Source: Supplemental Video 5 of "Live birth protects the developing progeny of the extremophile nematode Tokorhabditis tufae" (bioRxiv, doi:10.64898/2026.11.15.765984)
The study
T. tufae, a nematode from the salty, arsenic-rich Mono Lake, carries its larvae in the uterus and gives birth to them. The authors study the anatomy, physiology and behavior behind this, including the roles of mother and larvae in birth.

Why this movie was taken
A chemical (EMS) mutagenesis screen gave a mutant, ky1212, classed as Unc (uncoordinated) by reference to C. elegans mutants. The movie places it beside wild type. Left panel: a wild-type day-2 adult; right panel: an Unc day-2 adult, both labelled "live birth". They are separate recordings. Transmitted light, grayscale, no fluorescent marker. The methods for such recordings describe adults in NGM buffer on 2% agarose pads, 10x objective, on a moving stage that tracks the animal, so position in the field is not a measure of travel. Described as real-time; no clock is printed, the frame rate of this file is not stated (20 or 120 frames/s at capture), and many frames are repeats. Scale bars 200 µm.

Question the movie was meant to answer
How do mothers and larvae of each genotype move around the time of birth?

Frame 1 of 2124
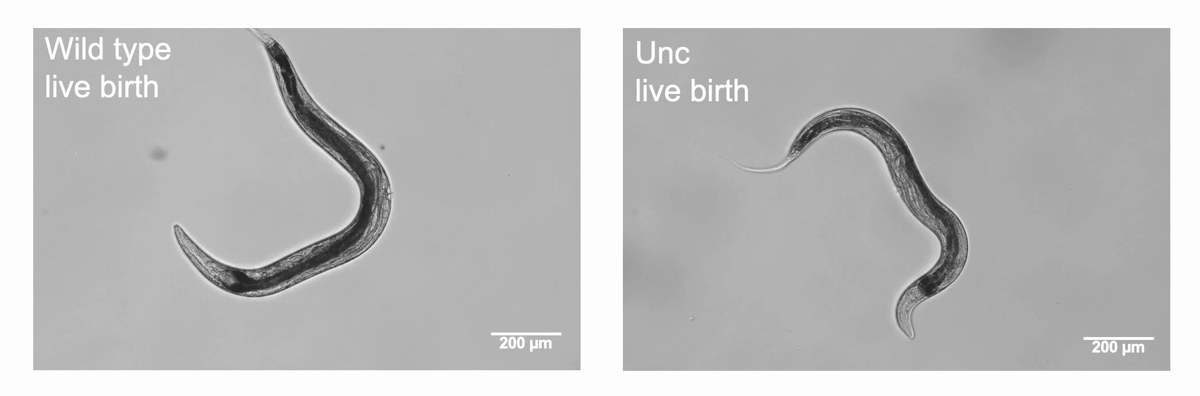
Both mothers are gravid nematodes whose one body wall has to serve two jobs, moving the animal and housing its brood. In each, a clear pharynx fills the blunt head, a granule-rich intestine forms the opaque cord down the body, and the tail tapers to a fine spike. The uterus lies beside the gut and opens at the mid-ventral vulva, probably the small notch on the outer side of the wild-type mother's bend. Long, fine-edged bodies run lengthwise beside her gut there, as expected for hatched, elongated larvae rather than oval eggs, although single larvae cannot yet be traced.

In C. elegans, motor neurons drive alternating dorsal and ventral muscle contraction for swimming, while separate vulval and uterine muscles, under their own neurons, expel eggs. A live-bearer adds another possible force, the larva's own wriggling. Because ky1212 is uncoordinated, comparing it with wild type asks how birth fares when movement is disturbed, perhaps in mother and larvae alike.

No larva is outside either mother yet. The wild type holds one broad bend with its ventral side outward, and the mutant holds several tighter curves. A single posture cannot show a motor defect, since a healthy swimmer passes through many shapes.

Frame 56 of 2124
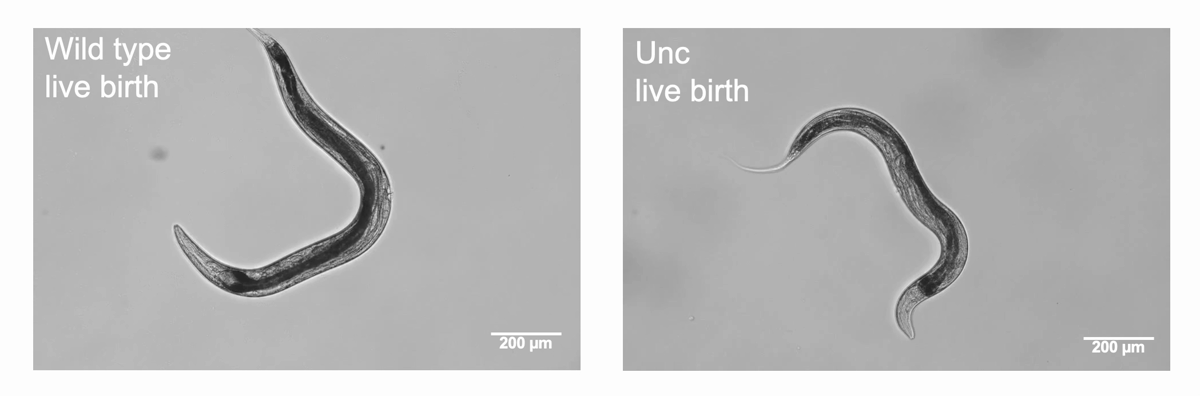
Neither mother visibly moves or gives birth over this interval: every bend, and the brood inside, keeps its shape. This stillness should not be read as paralysis in the mutant or as a pause before birth in the wild type. Both separately recorded animals are equally unchanged and the file contains many repeated frames, so this is probably a held opening image.

The mutant mother does show that she carries a brood too. Long, fine-edged bodies lie lengthwise in her mid-body, probably hatched larvae, and they crowd the dark intestine against the opposite body wall. A tiny projection on the wall beside them is probably her vulva, which would make that side ventral. If so, ky1212 still allows embryos to develop into elongated larvae in the uterus, leaving movement and expulsion as the steps to compare. Whether those larvae can wriggle cannot be judged yet.

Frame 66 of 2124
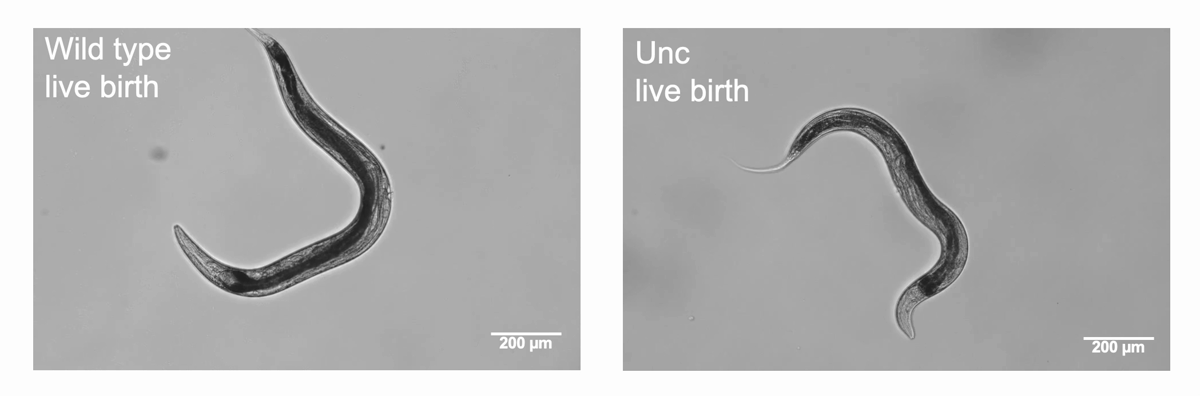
Neither mother bends, shifts her brood or releases a larva over these few frames. The wild type keeps the same broad bend and the mutant the same series of tighter curves, with the larva-like bodies still lying lengthwise beside each gut. Both recordings dim slightly and evenly at the same moment, without any movement of either body, so the change reflects lighting or encoding, not muscle activity.

That shared step probably marks the end of a held opening image and the start of playback. If so, the stillness so far says nothing about either animal's muscles, and neither can be called paralysed or resting. Whether the mutant's body-wall muscles, or her larvae's, can drive normal bending therefore remains open.

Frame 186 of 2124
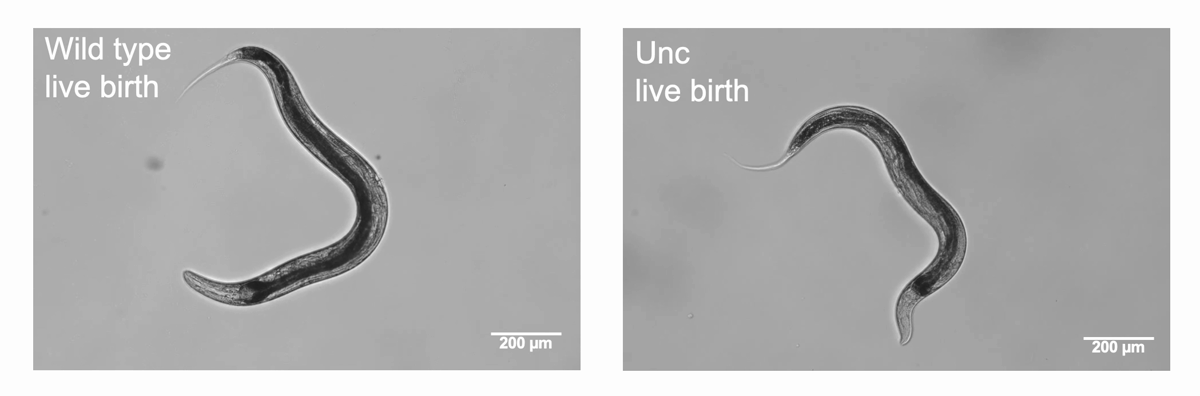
The wild-type mother has begun to bend, mostly at her two ends. Her head uncurls from the inner side of the body bend, while the tail, which was leaving the field, curls inward and comes into view. If the notch is the vulva, that inner side is dorsal, so dorsal muscle is probably relaxing at the head and contracting near the tail. The notch also slips from the crest of the mid-body bend to just tailward of it. The bend is therefore moving headward along her body, the direction bending waves take in C. elegans when reversing, though the shift is small.

The mutant changes far less: her curled head tip straightens slightly while the trunk keeps its curves. She is therefore not wholly paralysed, and her recording is not simply a held image. Her weak trunk movement fits an Unc defect, but a short pause could look the same.

Neither mother releases a larva. The larva-like bodies still lie lengthwise, and any shift in them cannot be separated from the mother's own bending.

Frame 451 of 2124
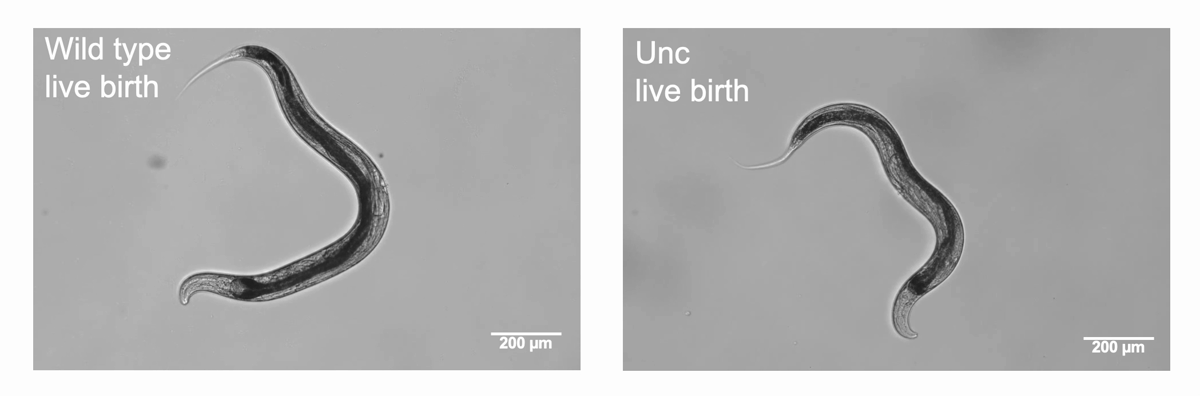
The wild-type mother moves her head while her trunk stays nearly still. Her snout swings from the inner, probably dorsal, side to a hook on the vulval side, forming mostly early and then holding. Ventral head muscle is probably contracting; in C. elegans, nerve-ring motor neurons can bend the head separately from the trunk. The bend does not spread tailward, and her mid-body curve stays put, so the brief headward shift noted earlier did not become a sustained reversal.

This still trunk makes brood movement easier to see. A rounded, loop-like outline appears just headward of her probable vulva by about frame 313 and advances from about 50 to 90 µm headward of it by 449, with narrow lengthwise outlines trailing back toward the vulva. It is probably the bend of a doubled-over larva, or its leading end, sliding along the uterus by wriggling, although uterine squeezing could also move it.

The mutant likewise only hooks her snout, keeping her trunk curves. Since the wild type's trunk is quiet too, this stillness does not yet reveal the Unc defect. Neither mother has released a larva.

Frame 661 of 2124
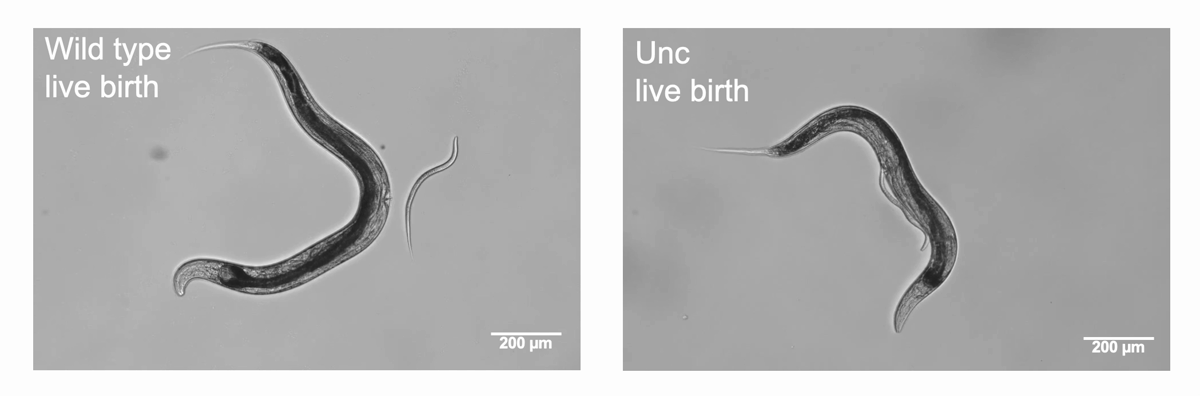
Both mothers now deliver a larva through the mid-ventral opening, blunt end first, which confirms that the notch is the vulva and the elongated bodies beside the gut are hatched young. The mutant's larva starts first and emerges more slowly: its tip shows at about frame 597–601 and its tapered end comes free near 641. A rounded loop tailward of her vulva moves up to the opening and vanishes as the larva leaves, as expected if it lay folded in the uterus. The wild-type larva is only a tip at 621, part-way out at 625 and completely free, nearly straight, by 629. It then bends into an S shape, which suggests its own muscles are working.

The wild-type mother's trunk keeps its curve throughout, so a large body bend did not force her larva out. The mutant's trunk is also still when her larva first protrudes, but from about 609–621 her bends shift about 100 µm headward, the reversing direction in C. elegans, while her head and tail straighten. That movement could help the rest of the larva out, or be a reaction to it.

Vulval muscles may open the exit, while uterine squeezing, internal pressure or the larva's wriggling could supply the push. Thus ky1212 does not block emergence, although the newborn stays against its mother while the wild-type one stands clear.

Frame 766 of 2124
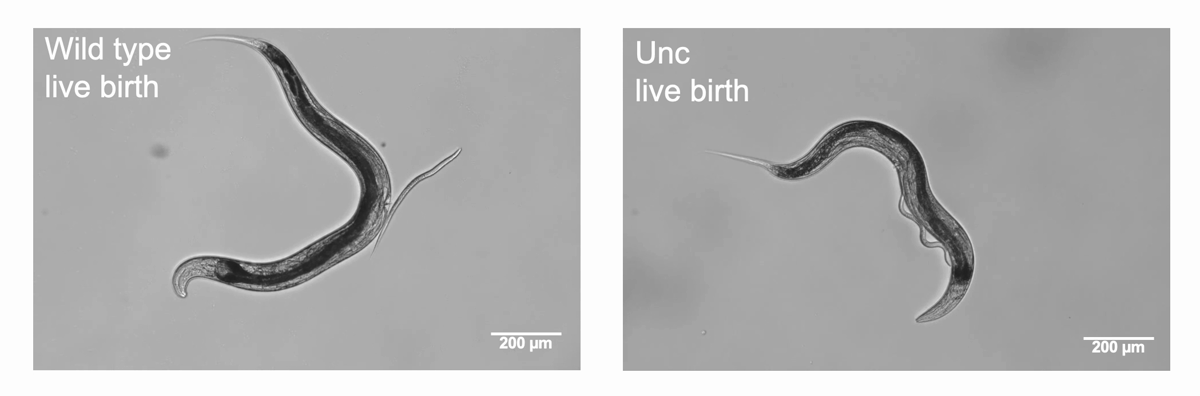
The newborns are now moving under their own muscle power, in the mutant as well as the wild type. The Unc larva, already fully out, lies along her ventral wall with its tapered end beside the vulva. Its leading end slides toward her head early on, then advances little. Tight bends meanwhile multiply along its body, beginning at that end and extending toward the vulva. This shows that ky1212 larvae can bend actively. The larva still hugs its mother, so its bending yields little escape, perhaps because of poor coordination, adhesion or contact with her wall.

The wild-type larva loosens its S shape, bends its leading tip briefly to the opposite side near frame 737, and swings back until its tapered end overlaps its mother's flank, so being free does not mean immediate departure. Her trunk stays nearly still.

The mutant mother moves more: her head curls ventrally, and the bends along her trunk shift a further 60–70 µm headward as a new dorsal bend grows near her tail. Her muscles can therefore pass a bend along the trunk, slowly and in the reversing direction. This reshapes the wall the larva lies on, so some of its displacement may be hers.

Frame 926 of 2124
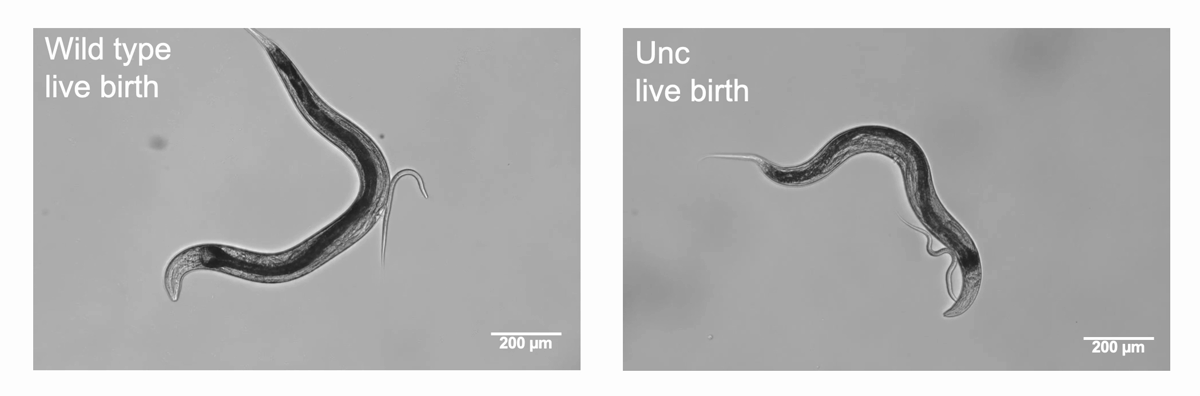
Both newborns are making active bends, and the mutant larva is now travelling. The wild-type larva curls its free, blunter end first toward its mother's tail, then swings it the opposite way into a cane-like hook by frame 873, while its tapered end swings alongside her flank and straightens. Such a reversal probably reflects alternating contraction of opposing body-wall muscles, although one reversal does not establish a sustained swimming wave.

The Unc larva slides headward along its mother: its leading end reaches her head bend while its tapered end clears the vulval region, and its forward curves open into a broad bow. Its own bends, braced against her wall, probably help drive this. Her ventral head curl and her trunk bends, which move about 57 µm farther headward, may also carry it.

The wild-type mother is no longer quite at rest. Her ventral head bend extends back toward the neck and her mid-body dorsal bend slides about 46 µm tailward, leaving the vulva headward of its crest. Both move together, as a slow forward-type wave would. It is far slower than her larva's bending, which it is unlikely to drive. No second larva emerges from either mother.

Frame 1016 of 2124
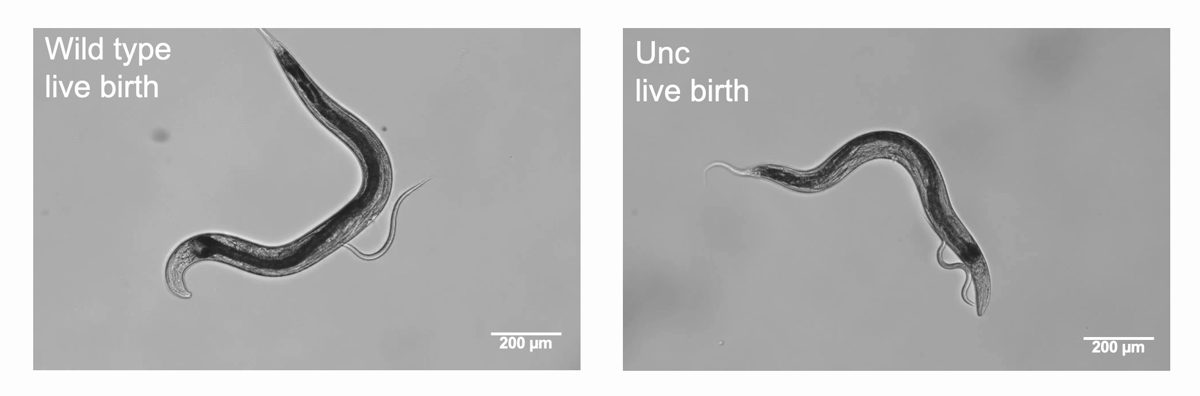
The wild-type newborn is now probably swimming, driving bends of alternating direction along its body. Its blunter, probably head, end flips from its hook to the opposite side by frame 953, and that new bend deepens toward its mother and passes back along the body, looping the larva almost double by 997. It thereby turns round: by 1016 the blunt end meets her flank headward of the vulva, and the tapered end points away. In C. elegans, such a deep turn is how a worm reverses its heading. These alternating bends strengthen the case for coordinated body-wall muscle, which one reversal could not establish. Meanwhile her ventral head bend and mid-body dorsal bend each creep only about 40 µm tailward, so the larva powers this turn itself.

The Unc larva deepens its bends and draws its tapered end headward, but its leading end gains little and it stays against her wall. Its earlier travel has therefore slowed. Its mother uncurls her head while her trunk bends shift a further 40–60 µm headward and a new ventral bend appears near her tail, so she continues a slow reversing-type wave. Her uncurling may also reshape the larva. Neither mother delivers again.

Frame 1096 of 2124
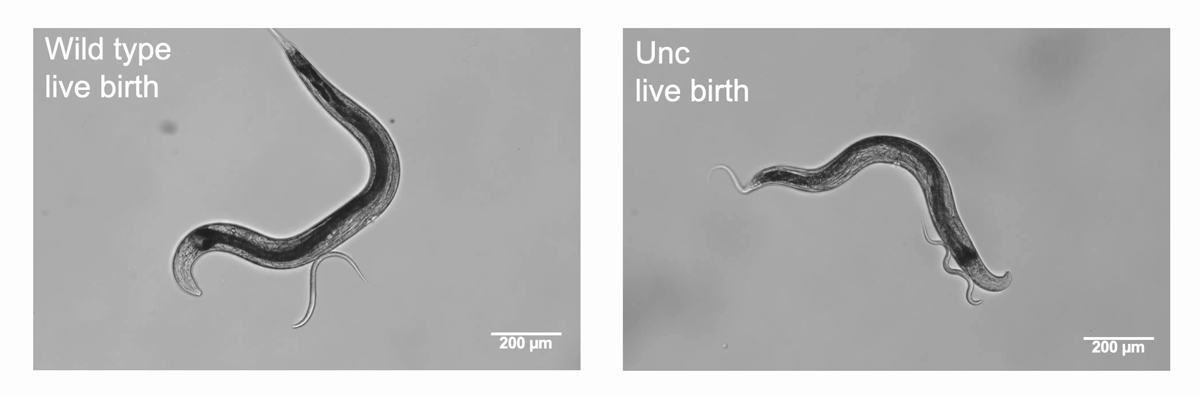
The wild-type newborn is now clearly swimming, passing bends from its blunt, probably head, end toward its tapered tail. It goes through nearly the same cycle of shapes twice: its tail swings onto its mother's flank at frames 1029 and 1069, with a cane-like arch after each. Repeated alternation is what opposing body-wall muscles acting in sequence should produce, and it pays off as travel: the larva advances blunt end first along her flank toward her head, briefly losing contact at 1083. Her own bends creep only about 30 µm tailward, so its own muscles supply the thrust.

The Unc larva bends without comparable progress. By 1029 its tapered end re-extends tailward along its mother, undoing its earlier drawing-in, and its small waves then largely persist. That suggests poor propagation of bends, though contact with her could also hinder it. Its mother swings her head into a dorsal hook, exposing the larva's leading end. Having bent her head both ways, she has working muscle on both sides there. Her trunk and tail bends still shift slowly headward, by about 35–60 µm, so her own bends do propagate. Neither mother delivers again.

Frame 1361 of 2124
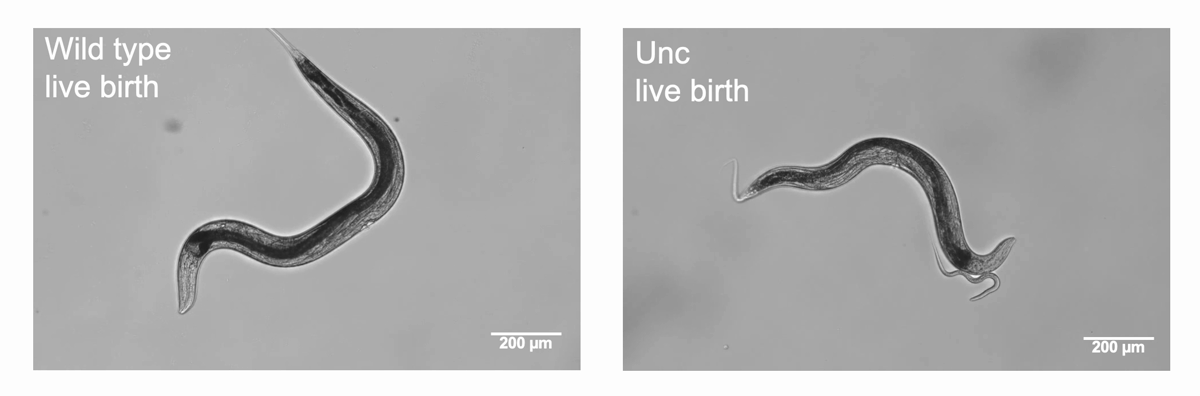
The wild-type newborn completes birth by dispersing: it swims free of its mother and leaves the field. Clear of her by frame 1121, it coils into a loop, opens into a cane-like arch and repeats the cycle, its tail brushing her head and flank until about 1265, and it is almost gone by 1317. The mother and nearby debris keep their relative positions, so the widening gap is the larva's own travel, powered by its body-wall muscles. Her ventral head bend shifts from snout to neck as the snout straightens, and her mid-body bend moves about 60 µm tailward, a very slow forward-type wave. Fine lengthwise outlines still fill the uterus near her vulva, so more larvae probably remain inside, but none emerges.

The Unc larva keeps bending but stays beside its mother's head region. Its leading hook opens between 1225 and 1321 and folds back the other way by 1361, while the bends behind it barely change. This strengthens the case that its bends propagate poorly, though maternal contact may still trap it. Its mother deepens and then slowly opens her dorsal head hook; her trunk bends finish their headward drift by about 1250 and then hold. In this pair, departure after birth differs more clearly than emergence.

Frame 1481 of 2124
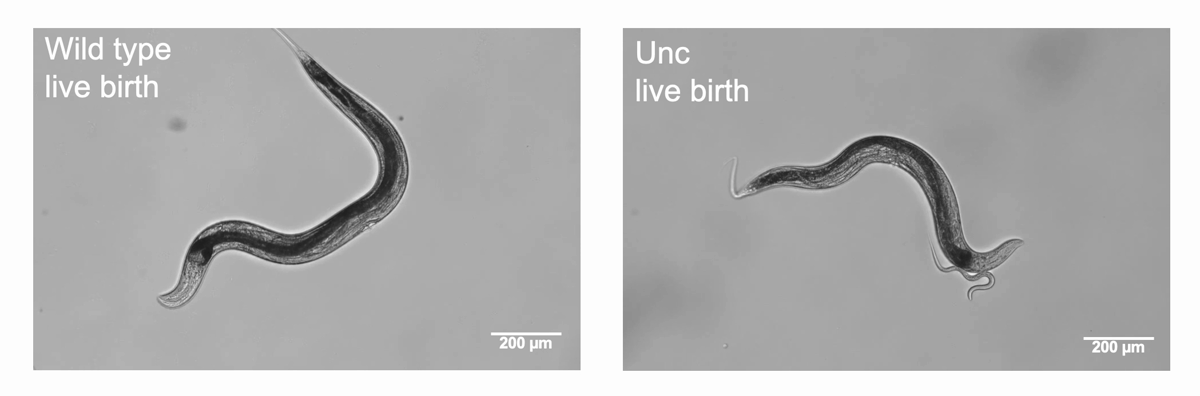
The wild-type mother passes a slow bend back from her head after the newborn has left. Her ventral bend does not simply open: it moves from the head to the neck, about 30 µm farther tailward, while the snout turns into a new hook toward the dorsal side and the mid-body bend creeps tailward by about 20 µm. Opposing head muscles are therefore working in turn, in the order of a forward-moving worm, though very slowly. The mutant mother is the quieter of the two here, shifting only her snout and tail spike slightly, so a still trunk alone cannot define the Unc defect when her own bends travelled earlier. Fine outlines persist in the wild-type uterus, but no second larva emerges.

The Unc larva remains active without escaping. Its leading end folds into a compact loop by frame 1401, then reopens and extends away from its mother by 1481, while its tapered end stays against her ventral wall. Muscle near the leading end evidently contracts and relaxes, but the bending stays largely local. Poor propagation along the body probably explains this, although adhesion to her could also pin the rear.

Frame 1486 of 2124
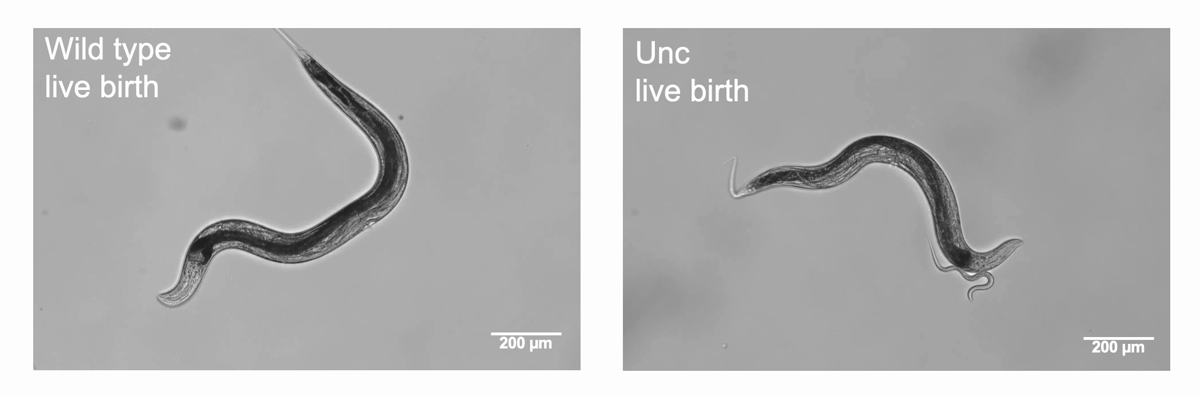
Neither mother nor the Unc larva visibly changes posture over these few frames. The wild-type mother keeps her trunk curve and small dorsal snout hook, and the fine lengthwise outlines in her uterus hold their arrangement up to the vulva. The remaining brood, if these outlines are larvae, is therefore not visibly being pushed toward the exit at this moment. The mutant's newborn likewise keeps its leading end extended away from its mother and its rear against her ventral wall.

The interval is too short, in a file with many repeated frames, to count as a pause in larval bending or as the end of labour in either mother. It neither strengthens nor weakens the idea that poor propagation of bends, or adhesion to the mother, keeps the Unc larva from leaving.

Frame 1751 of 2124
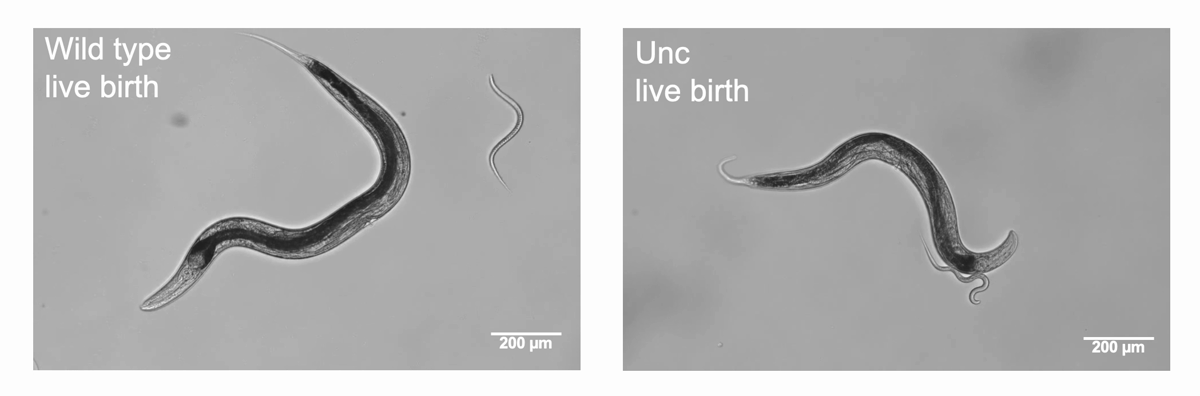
A wild-type larva, probably the earlier newborn, swims back into the field near its mother, entering by frame 1549 and passing her vulval region without touching her. No larva emerged in this interval, but its identity cannot be confirmed while it was out of view; if it is the same one, its departure was not a one-way dispersal. Its blunt, probably head, end leads, and bends start there and run to the tapered tail about once every 50 frames, carrying it about 0.6 mm, roughly one and a half body lengths, between 1605 and 1749. Coordinated body-wall muscle therefore sustains swimming without maternal contact.

The wild-type mother relaxes her dorsal snout hook until her head is nearly straight, and her tail spike bends dorsally. Her neck and mid-body bends creep about 40 µm farther tailward, and fine uterine outlines near the vulva rearrange slightly, perhaps by larval wriggling.

The Unc larva only recurls its leading end, with its rear still against its mother. She bends her snout dorsally and curls her tail spike, and her trunk bends now drift 35–45 µm tailward, the opposite way from their movement after the birth. Poor bend propagation remains likely in the larva, but only the wild-type larva is tested free of contact.

